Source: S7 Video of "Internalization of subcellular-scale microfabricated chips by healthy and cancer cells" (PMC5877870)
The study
The authors microfabricate silicon-based chips ("tags"), test structures for possible wireless cell trackers, add them without any coating or transfection reagent to cultured cancer cells and normal skin fibroblasts, and film how the cells and tags behave together.

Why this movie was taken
It is the breast cancer part of a comparison between cell types. Human MCF-7 breast cancer cells are filmed live on glass-bottomed chambered slides at 37°C and 5% CO2, with about one tag per five cells. The caption places it one hour after tags were added. The view is a single panel that appears to be bright field, with no fluorescent marker. Tags carry two layers of spiral aluminium coil encased in silicon oxide; they are about 1.5 µm thick and come in four sizes, 12 × 12, 9 × 15, 9 × 18 and 9 × 21 µm. Which sizes are in view, the frame interval and the total duration are not given; there is no printed clock or scale bar.

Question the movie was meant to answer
Where are the tags relative to the breast cancer cells, and how do the cells behave over time in their presence?

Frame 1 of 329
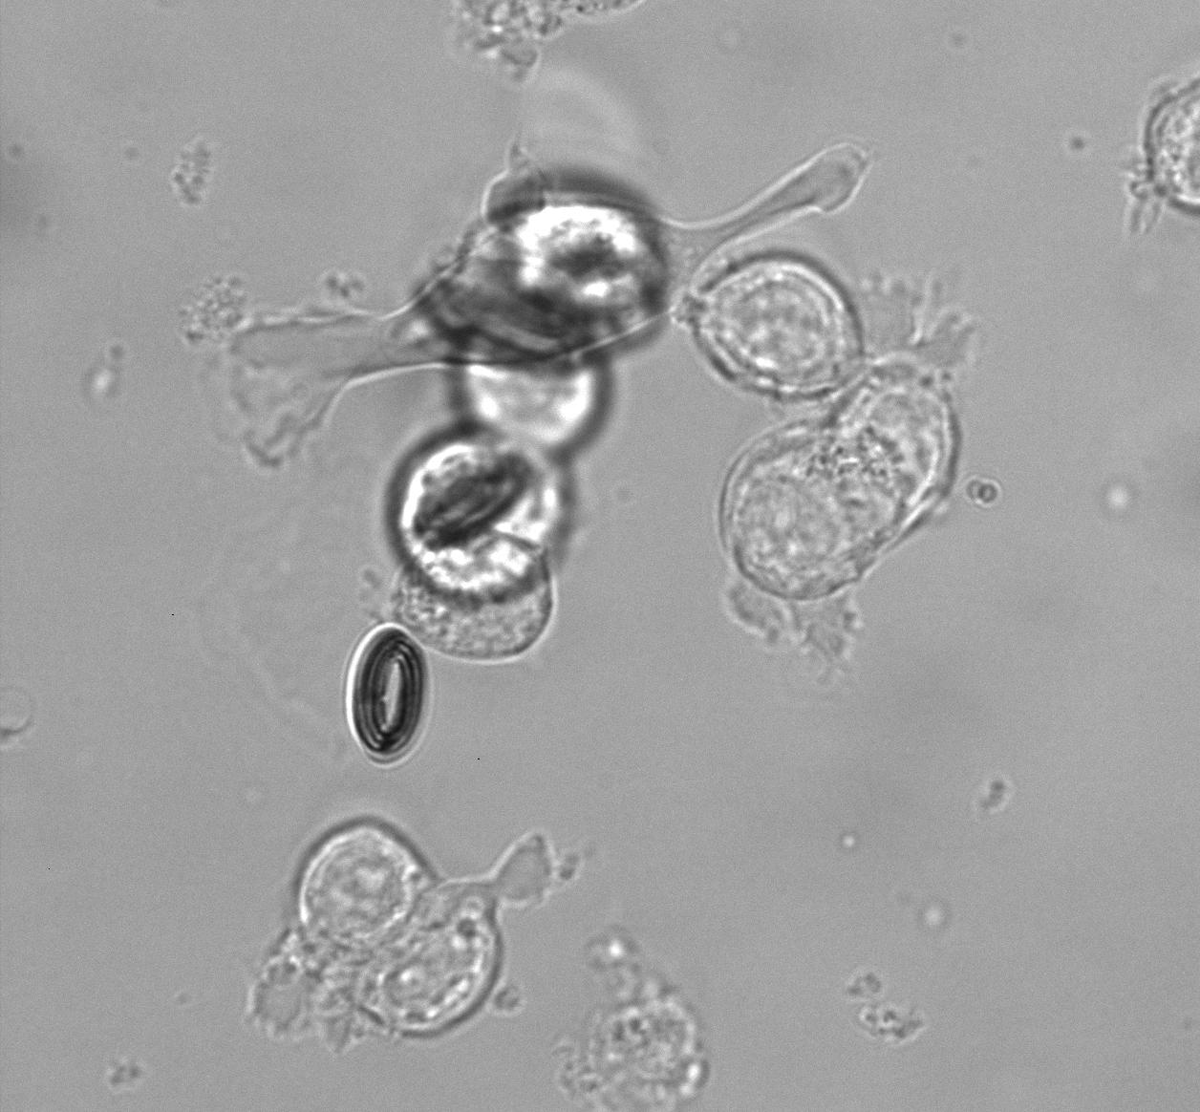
MCF-7 cells are epithelial breast cancer cells that grip glass through integrin adhesions, extend thin actin-driven lamellae and gather into islands held by E-cadherin junctions. They are not professional phagocytes, so the experiment asks whether they will contact, carry or engulf a bare silicon oxide chip nearly as wide as a rounded cell. In other cells, taking in something this large requires actin to push membrane around it, and an endocytic coat is too small for the job.

Here the cells are only partly spread. Most bodies are still rounded, singly or in pairs, with short ruffled skirts at their edges. One cell in the central cluster is well polarised, with a broad fan-shaped lamella on one side and a narrow, club-ended process on the other. Bright, refractile bodies are stacked above the focal plane, so these cells are probably piled up and weakly attached.

One tag lies in sharp focus near the glass, touching the cluster's lowest cell, and a very faint curved edge beside it suggests a thin lamella already reaches it. A second, tilted tag falls within the outline of a rounded cell, and dark material in the uppermost body may be a third. Bright field projection cannot separate a tag inside a cell from one resting on it, so uptake remains unproven.

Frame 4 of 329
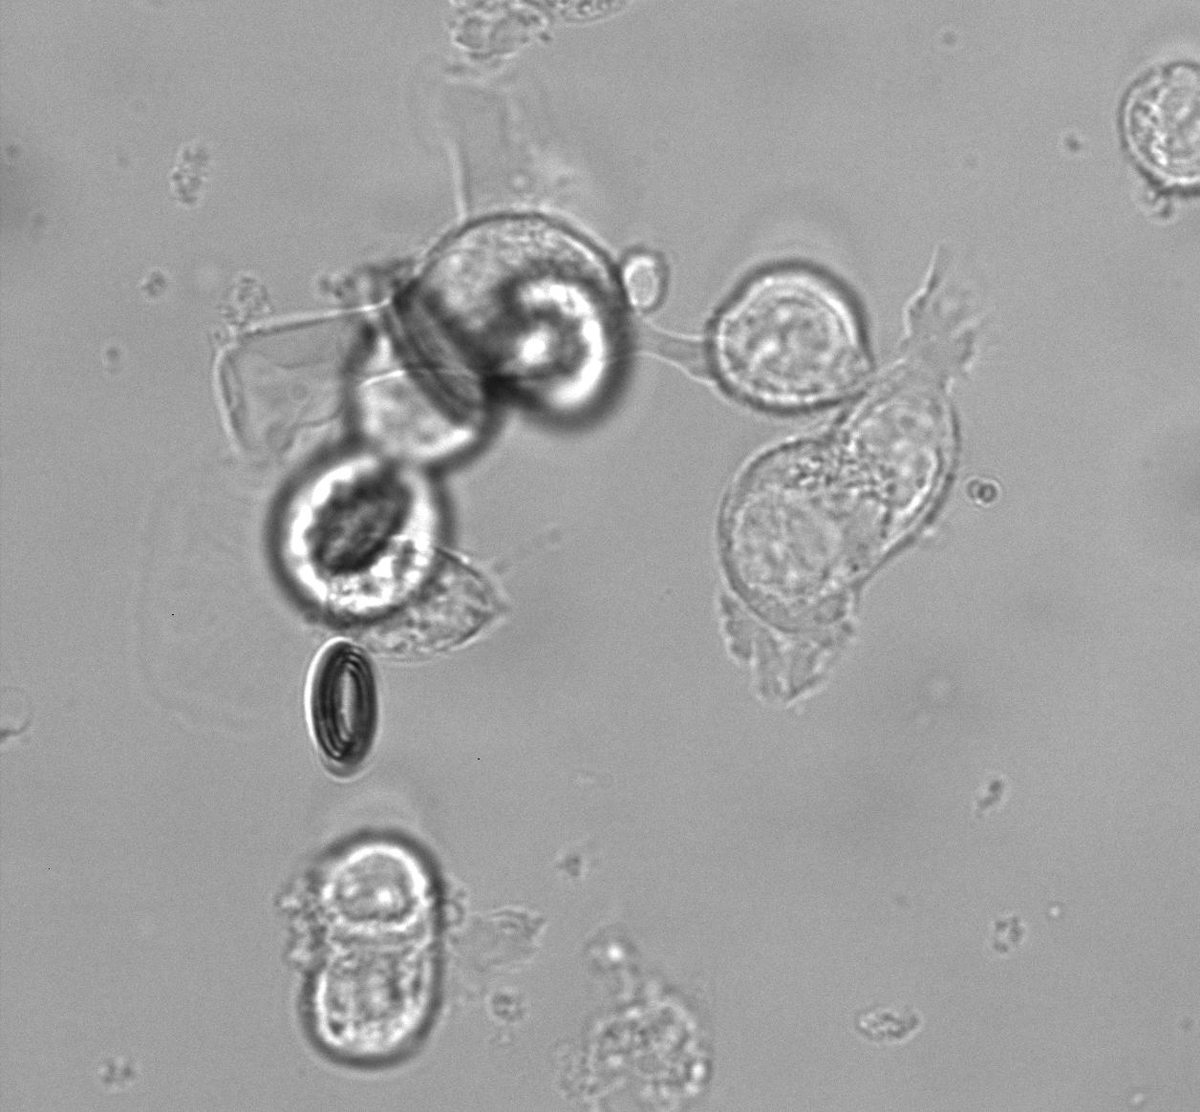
The lower end of the central cluster is migrating sideways and taking its tags along. A very thin, broad lamella spreads ahead of the lowest cell, from that cell or from a flat one beneath it. The lowest cell's opposite edge tapers into a pointed tail with fine fibres, as expected when rear adhesions are released. The tag near the glass moves the same way while nearby debris stays put, so flow or drift is unlikely. It probably sticks to the cell surface and is pulled through the cortex, which strengthens the suggestion that the lamella reaches it. The tilted tag also travels with its rounded cell, which fits either firm attachment or uptake.

The dark material higher up now shows a layered, edge-on profile, so it is very probably a third tag. There, the polarised cell has pulled in its club-ended process, leaving a small knob, and sends out a new lamella at another edge. The lower pair withdraws most of its skirts and pivots around a flat contact, consistent with cell-cell adhesion outlasting grip on the glass.

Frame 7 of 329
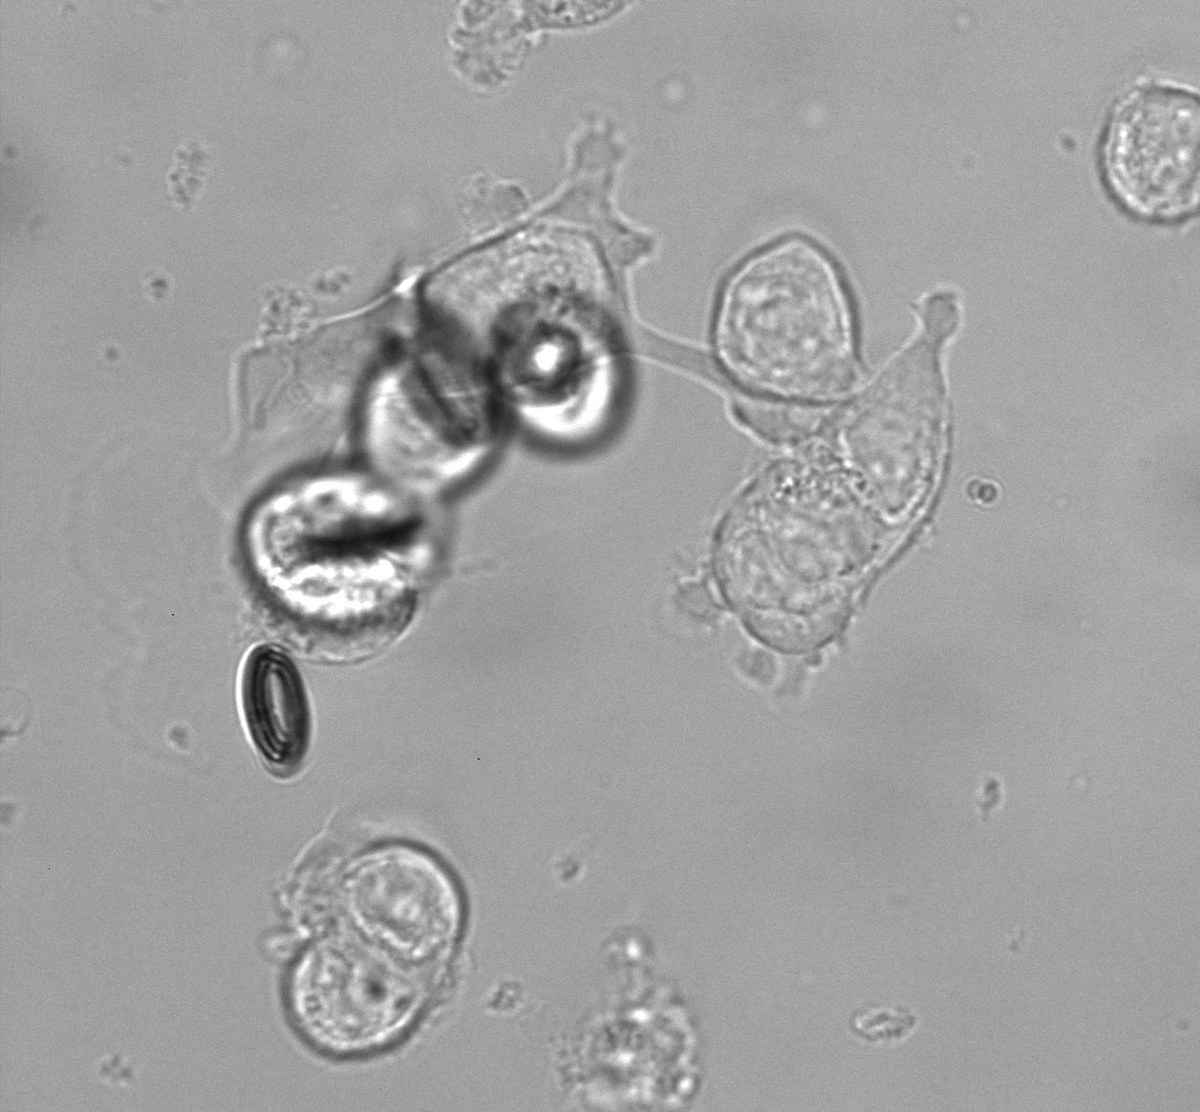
The lowest cell completes a step of its crawl: the pointed tail is drawn into a smooth, rounded rear with a few fibres left behind, while the very thin lamella still leads on the opposite side. Its tag keeps pace and swings so that the end touching the cell runs ahead of the far end, which supports towing from a local attachment. The tag in the rounded cell turns nearly edge-on as that cell elongates along it. Cortical movement could turn it on the surface or inside, so uptake stays unproven.

The polarised cell first extends a broad lamella, then replaces it with a narrower, branched protrusion on another side, so its front is unstable. Its process toward the neighbours crosses the gap, runs along the edge of the single cell and spreads a small sheet at the adjoining group. The single cell itself stays rounded and becomes only slightly angular, so the new contact is probably made by the polarised cell. The lower pair flattens and keeps pivoting without separating.

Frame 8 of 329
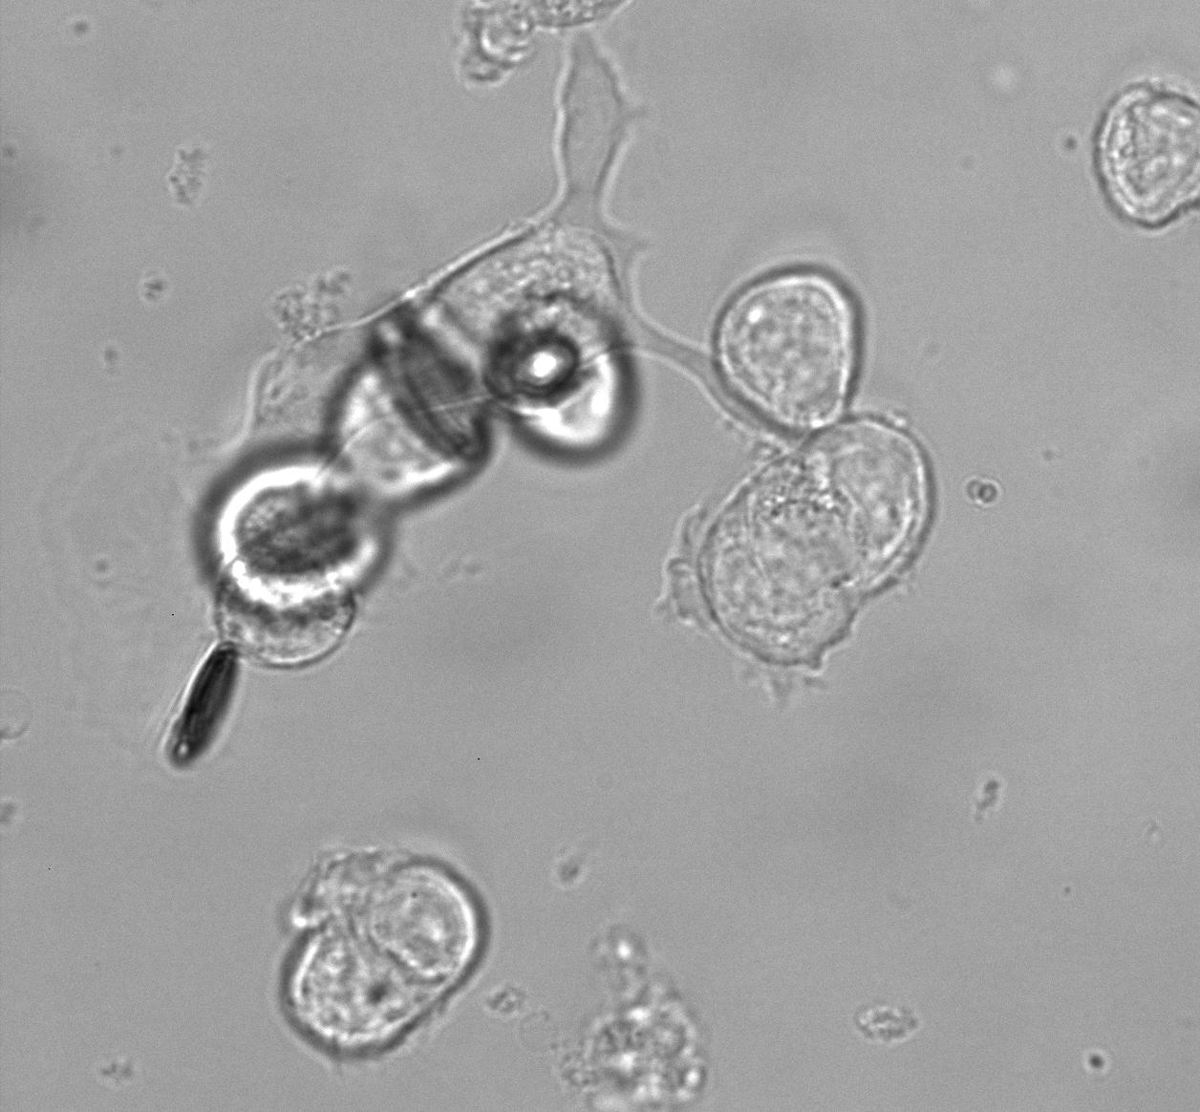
The lowest cell keeps moving toward the very thin lamella, and its tag now hangs on by one tip. The free end has swung past the attached end and the chip has rolled edge-on, so a small adhesion patch probably acts as a hinge, with no sign of engulfment. The tag in the rounded cell above turns back from edge-on toward a broader face as that cell becomes rounder, showing that its tilt is reversible. Again, cortical movement could do this from outside or inside.

The polarised cell's branched protrusion lengthens into a spindle-swollen process that appears to reach the cell at the upper border, so this front now persists. Its other process passes the single cell and still meets the adjoining group. That group's stretched member pulls in its long arm and rounds against its partner, so actomyosin contraction probably compacts the young island while cell-cell contact holds.

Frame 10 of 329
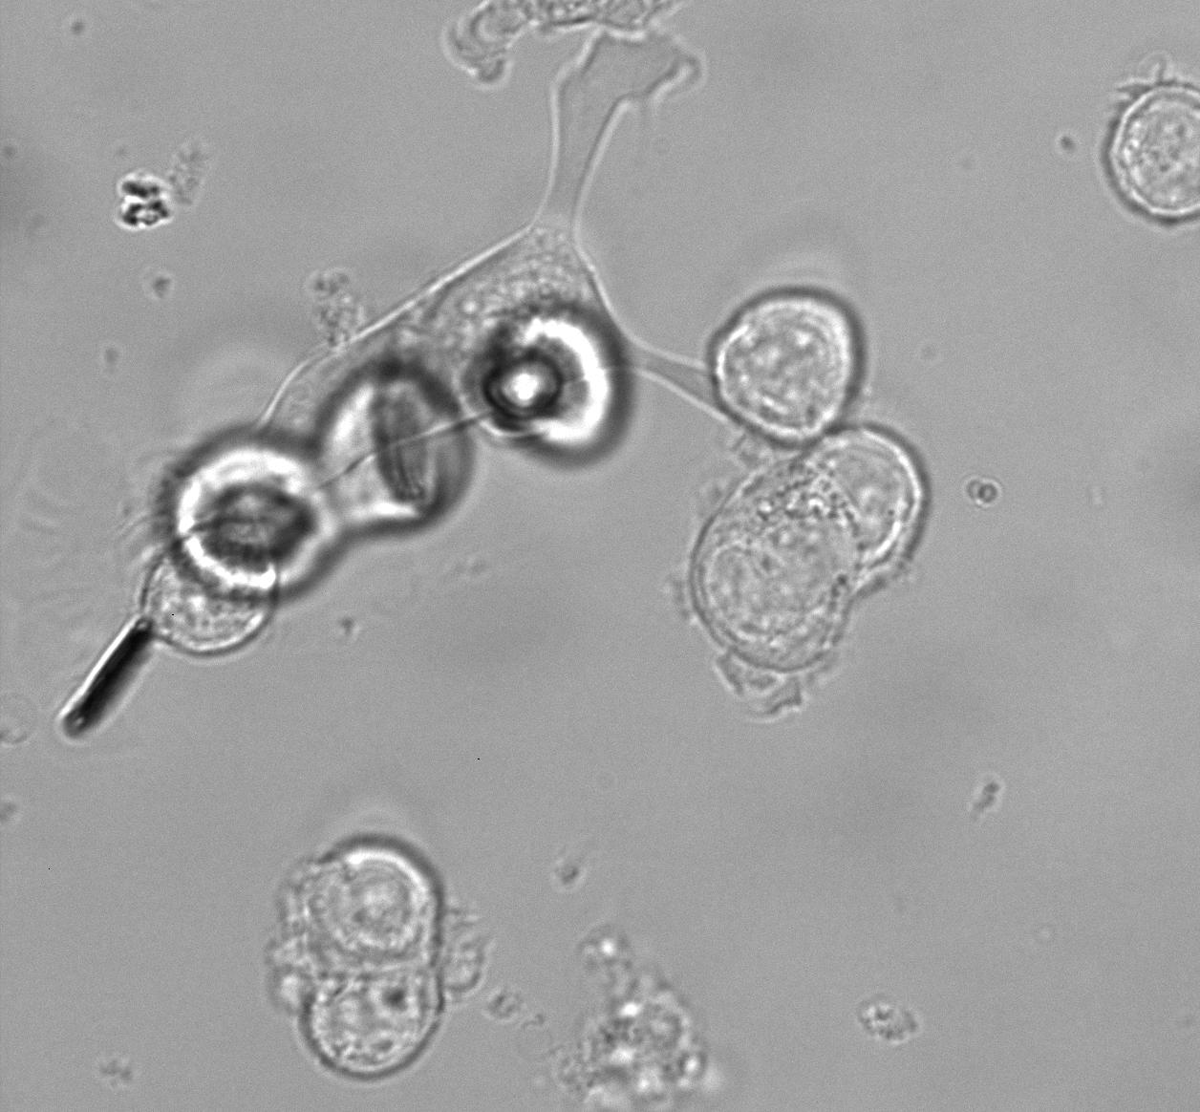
The chain carrying the tags moves as a unit toward the very thin lamella. The lowest cell and its tag travel together, and the chip still hangs by one tip at much the same angle. The hinge therefore bears steady towing, with no membrane visibly climbing the chip. A thin trailing process appears briefly behind this cell and then disappears, as expected of a rear adhesion pulled out and released. The third tag turns upright as its cell rounds, so it too follows its cell, inside or outside.

A sharp line near the glass runs beneath the stacked cells, probably the lower edge of the polarised cell. If so, they ride on that cell, and the thin lamella ahead of them may be its front.

The polarised cell's upper process broadens into a fan beside the upper cell while its neck narrows. Its edges straighten, suggesting actomyosin tension between anchored ends. The lower pair pivots further and regrows ruffles on both sides without separating.

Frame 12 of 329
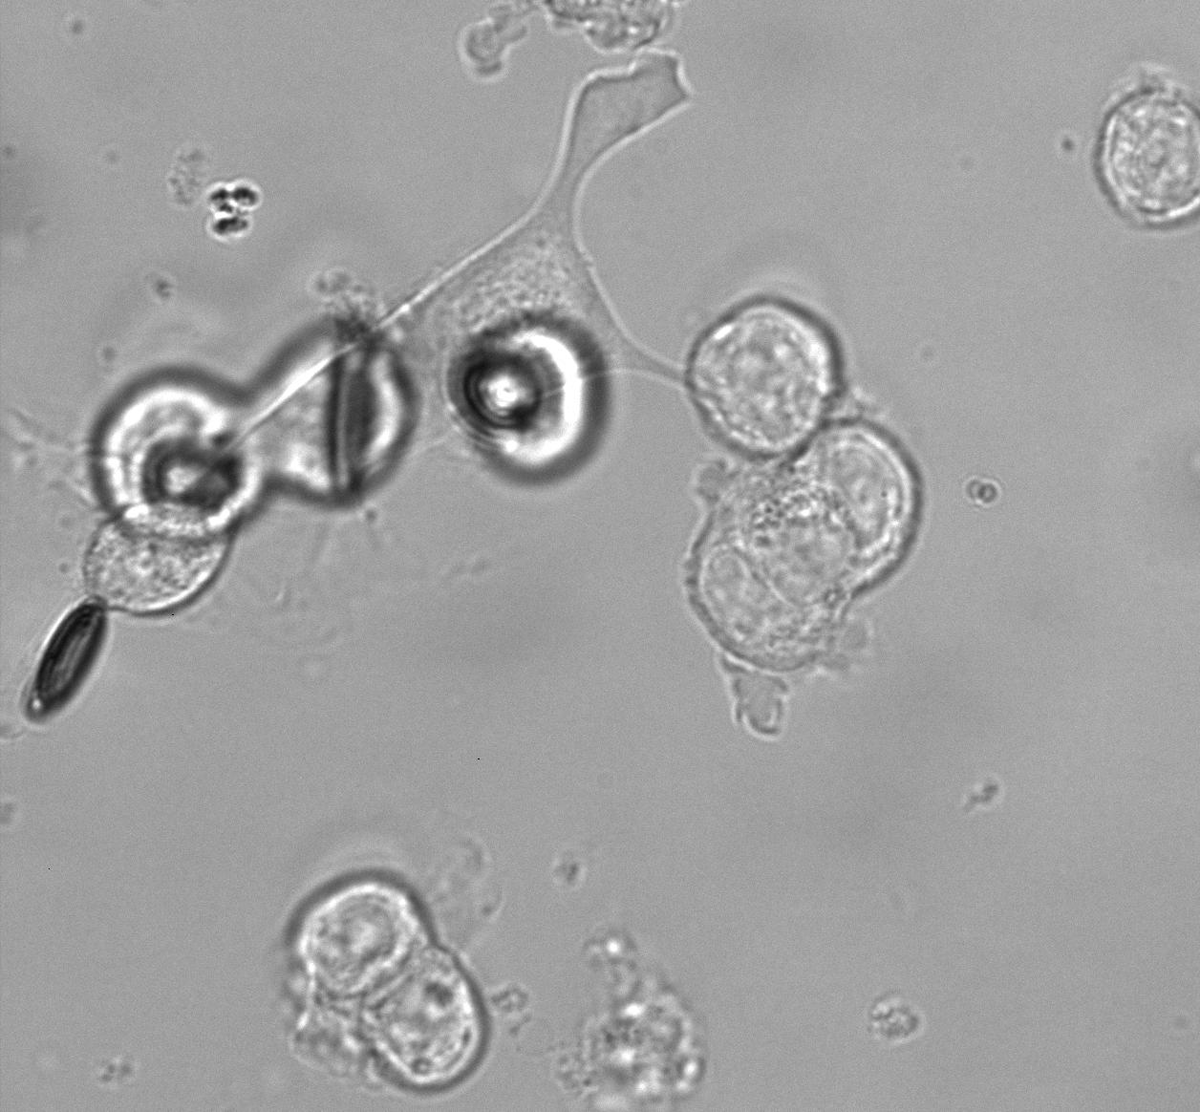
The tag-carrying chain moves farther from the refractile bulge and swings over the polarised cell's flat sheet. A gap opens between the third tag's cell and the bulge, and the sheet's sharp upper edge, which ran beside the chain, now crosses beneath it as a straight line. The chain therefore still seems to rest at least partly on that cell, and the straight edge suggests actomyosin tension toward its upper anchor. Fine fibres and a faint scalloped rim appear near the glass on the chain's other side. They could be adhesions the chain leaves behind or the start of a new lamella from the cell beneath. Tag and lowest cell still share one tip contact, but the chip rolls to show more of its face, as a flexible hinge would allow. The third tag turns edge-on and spans its cell from border to border, still inside or outside.

The polarised cell's upper fan withdraws from the upper cell, ending that contact. Its process toward the neighbours thins to one strand meeting the single cell, so it now appears stretched between opposing pulls. In the overlapping group beside it, three outlines can now be told apart, so it holds three cells rather than two. The lower pair swings sharply, mostly late in the interval, shedding one skirt but keeping its junction.

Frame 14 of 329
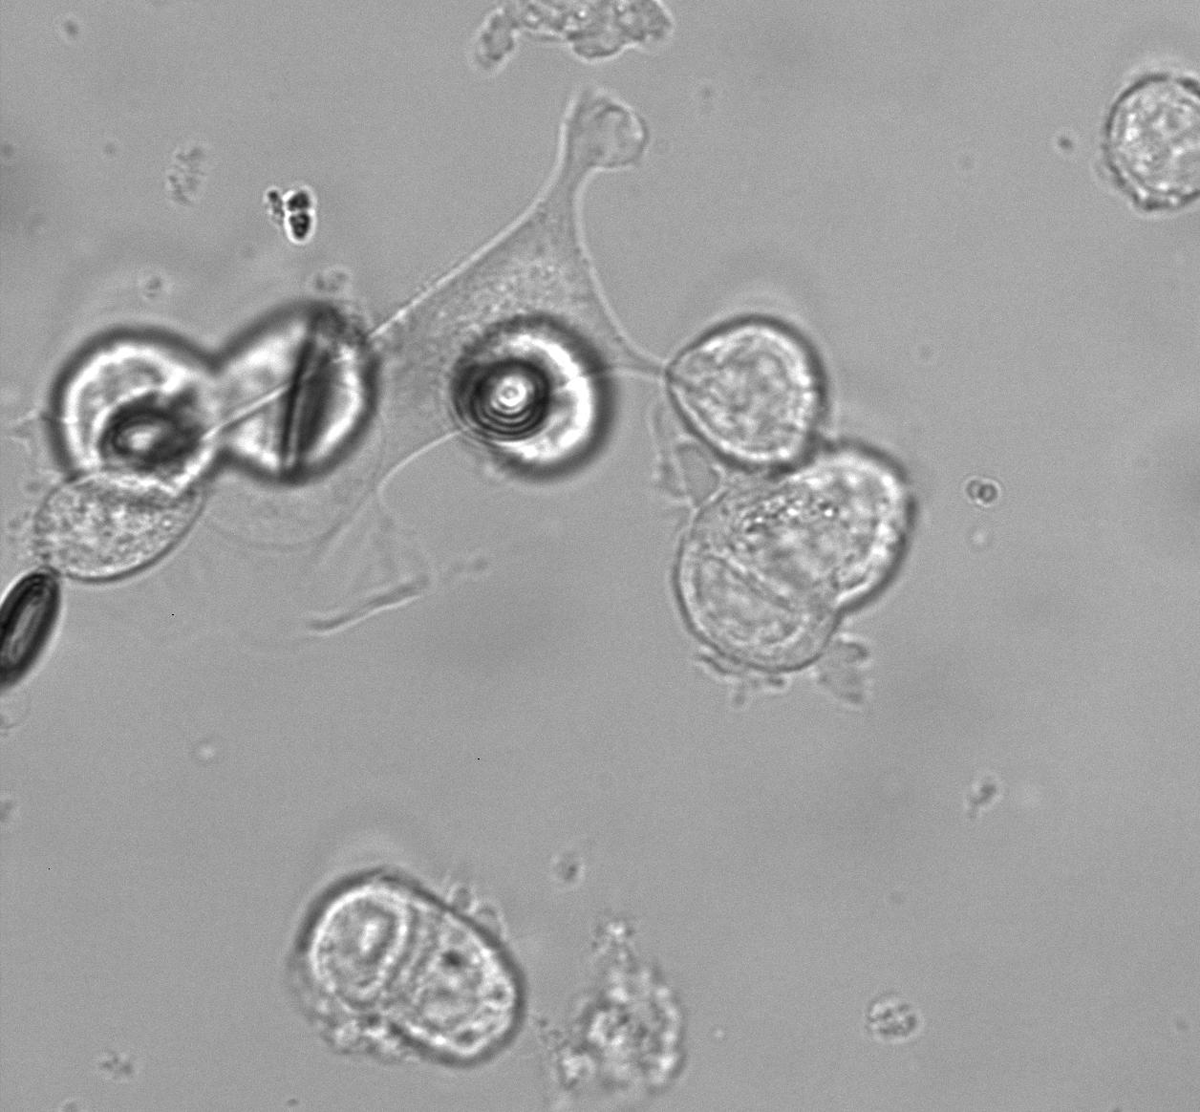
The polarised cell rebuilds a front beneath the tag-carrying chain as its upper fan collapses into a small knob farther from the upper cell. A very thin sheet spreads early in the interval, along the line where the fine fibres lay, so those were probably its first protrusions. It then partly draws back, leaving a thick, folded rim and a deeply curved edge, as actin-driven spreading followed by ruffling and contraction would. A faint round outline, probably a flattened nucleus, begins to show in the sheet next to the chain. The sharp upper edge still crosses below the out-of-focus cells, so they probably ride on this cell.

The chain keeps advancing with all three tags. The lowest cell elongates and tows its chip by the same tip to the field edge, without visible wrapping.

The single cell is drawn to a point where the polarised cell's strand meets it, so that contact probably bears tension. The lower pair withdraws its upper ruffles and settles into a smooth oval with a straighter junction, consistent with cadherin-based compaction.

